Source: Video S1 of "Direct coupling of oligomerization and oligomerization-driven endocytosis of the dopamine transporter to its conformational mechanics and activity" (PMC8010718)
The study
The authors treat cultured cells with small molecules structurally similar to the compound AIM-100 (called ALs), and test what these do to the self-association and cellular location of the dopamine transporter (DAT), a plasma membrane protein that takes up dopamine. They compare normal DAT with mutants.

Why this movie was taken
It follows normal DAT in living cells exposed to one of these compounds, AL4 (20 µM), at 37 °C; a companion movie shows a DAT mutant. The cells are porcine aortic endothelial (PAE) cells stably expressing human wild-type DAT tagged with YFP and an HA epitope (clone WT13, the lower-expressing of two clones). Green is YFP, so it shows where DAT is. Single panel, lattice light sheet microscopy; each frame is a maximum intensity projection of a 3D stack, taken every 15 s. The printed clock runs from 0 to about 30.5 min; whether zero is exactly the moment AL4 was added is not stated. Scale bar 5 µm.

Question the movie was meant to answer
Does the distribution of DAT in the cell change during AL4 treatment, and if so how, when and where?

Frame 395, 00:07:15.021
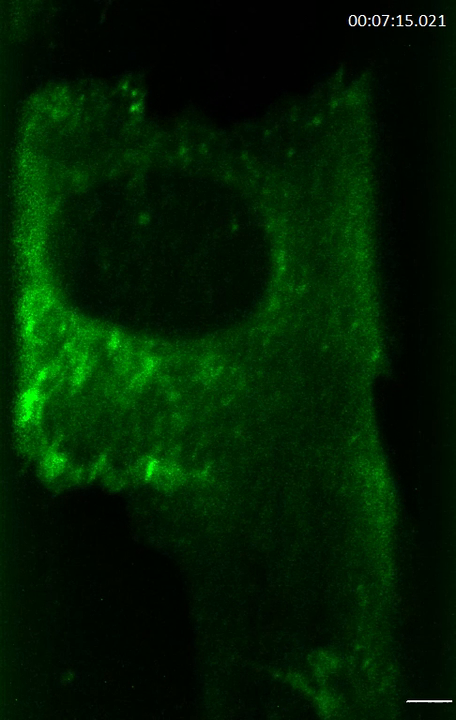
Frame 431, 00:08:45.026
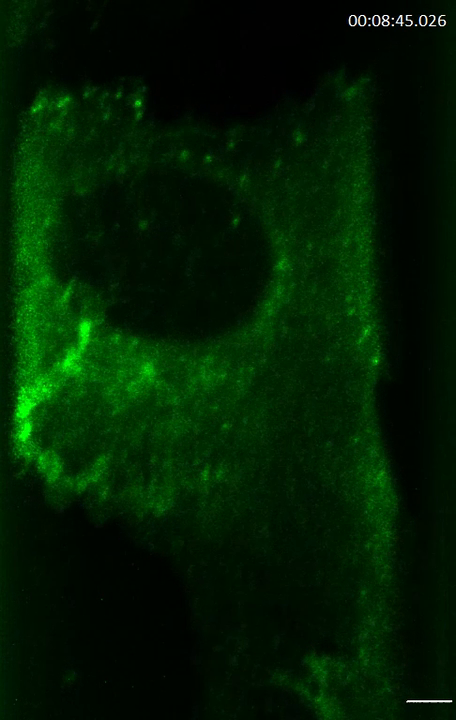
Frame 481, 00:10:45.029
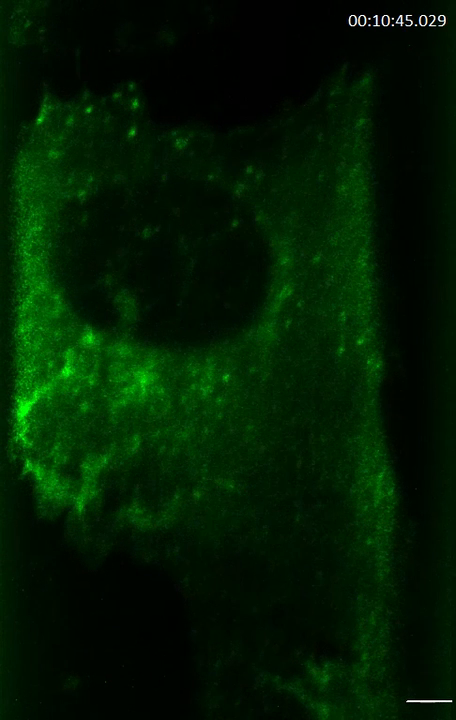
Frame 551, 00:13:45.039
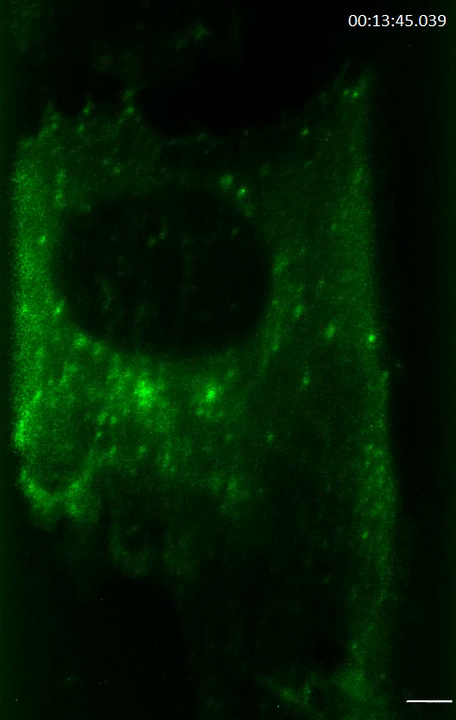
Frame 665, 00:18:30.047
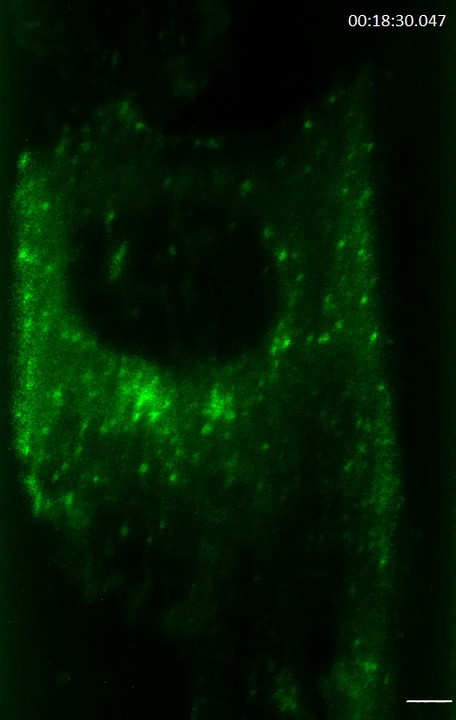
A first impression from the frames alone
Different parts of one cell convert from sheet to puncta at very different times. Seen: puncta become evident near the far margin and on the quiet lateral side by about 7 to 11 min, while the near lateral side keeps a grainy, mostly continuous sheet until about 25 min and then breaks into many bright spots within a few minutes, as its corner retracts. Inference: one compound bath would be expected to reach all the membrane at similar times, so the delay suggests a local control, such as membrane tension, membrane reserve in folds, local DAT density or access to endocytic machinery. A release of tension during retraction could trigger the late conversion. Alternatively, the late spots are bunched membrane, or structures moving in from outside the imaged strip.

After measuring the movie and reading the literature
Late spots at a cell's edge, largely masked
In one drug-treated cell, a bright side seems to turn from a smooth sheet of dopamine transporter into spots later than the rest, but that side is too bright and grainy for early spots to be seen reliably, so the delay is unproven, although a real burst of bright spots does appear there after about 24 minutes.

What could not be tested comes first: why the near side changes late. No tension probe, surface stain, raw stack or whole-cell field exists here, and there is one burst in one strip of one cell.

The reader saw one side of the cell remain a smooth sheet of transporter for about 25 minutes while other parts became spotted earlier. On the surface this is right. Relative to the local sheet, spots plateau at the far margin by 4-8 min, climb beside the nucleus and on the right at about 14-16 min, and jump in the near-side strip only after 24 min.

But the strip is a poor place to look. It is two to three times brighter and much grainier than the right side, along a straight, nearly fixed border. Real right-side spots pasted into it were found 0-21% of the time before 14 min and 22-51% at 16-20 min, against 77-92% when pasted back on the right. Spots can still be seen there from about 11-14 min, and at a matched bright cut-off its density at 18-20 min is similar to two of three other regions. So a 25-minute onset is wrong; an earlier, shorter delay can be neither shown nor excluded. Brightness did not predict onset across tiles, which counts against masking as a complete explanation.

The burst after 24 min is real and is not unmasking, because detection did not improve then. I first thought spots entered from outside the image. The mass-balance baseline did not support that: the net gain was ordinary (19 of 82 steps as large) and total strip light was roughly constant. Gathering, endosome traffic or conversion in place remain possible. The corner had already moved about 10 um before 20 min without a burst, so tension release is not a convincing trigger, but it is untested.

No clear repeat was found in the two other movies. A bright ruffle patch in Video S2 became separable late without more bright spots; the AIM-100 movie was only viewed.

The paper gives one onset time per construct and no regional timing. Figure 9B/C prints this very cell but labels it the N-terminal deletion mutant, while captions call Video S1 wild type. The videos are probably swapped. Nearest earlier work describes DAT clustering and accumulation at edges with AIM-100.

Verdict: regional appearance and late burst confirmed, 25-minute onset not confirmed, local mechanical control not supported. The probable mislabelling is the useful by-product.

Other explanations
A. Local tension delays conversion and retraction triggers it (about 12%). For: the burst overlaps corner withdrawal; total strip light is roughly conserved, compatible with conversion in place; tension loss raises another dynamin-independent pathway elsewhere. Against: the top corner had already retracted about 90 px (10 um) by 20 min with no comparable burst; the later retraction 'jump' depends on threshold. Tension untested.
B. Higher local DAT density or folded membrane truly slows conversion (about 15%). For: brightest strip; low early sensitivity leaves it open. Against: bright spots at 18-20 min are as dense as in two of the three other regions measured; no brightness-onset link.
C. Unequal drug arrival (about 2%). For: drug timing is not stated. Against: bath application and spots in the strip by 11-20 min.
D. Arrival from outside the strip (about 10%). For: clumps appear within 15 s near the left limit. Against: mass balance is ordinary.
E. Endosome traffic, or surface membrane bunched by retraction (about 50% together, for the burst only). For: compact mobile spots, shrinking corner. Against: no surface stain separates them.
F. Pure unmasking explains the burst: rejected, recovery did not improve.
G. Duplicate frames or saturation: rejected.

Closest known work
Nearest: PMC5896956 (opened in passages). AIM-100 clusters DAT almost completely in planar membrane, DAT leaves filopodia or clusters in them, and accumulates strongly at cell edges. Same: outcome differs by region, including edges. Differs: AIM-100, TIRF/confocal, no regional onset map. Latrunculin B and cdc42 inhibition had no effect on uptake, which weakens an actin/cdc42 control.
PMC8010718 (source, opened): same cell; one onset time per construct.
PMC6181995 (opened in passages): tension loss or de-adhesion raises CLIC/GEEC uptake through vinculin; other cargo, whole-cell manipulation. The source paper argues against CLIC/GEEC here.
PMC5358338 (opened in passages): tension loss triggers GRAF1/Rab8 endocytosis; other cargo.
PMC5511133 (abstract opening only): DAT conformation and filopodia.
Left as new: only one late burst in one strip of one cell, with its cause untested.

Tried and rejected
Influx from outside the strip as the main source of the burst (my first reading): not supported by the step baseline, 19 of 82 steps have as large a net change. Unmasking as the cause of the burst: rejected. Absolute spot counts alone: dominated by grain and ruffles. Tile onset map: noisy, many tiles at the earliest allowed time, no brightness link. Top-edge position as a retraction clock: threshold-dependent. Duplicate frames, saturation (0.03-0.16% of pixels): not the cause. Positive control: same puncta pasted on the right side, 77-94% found.

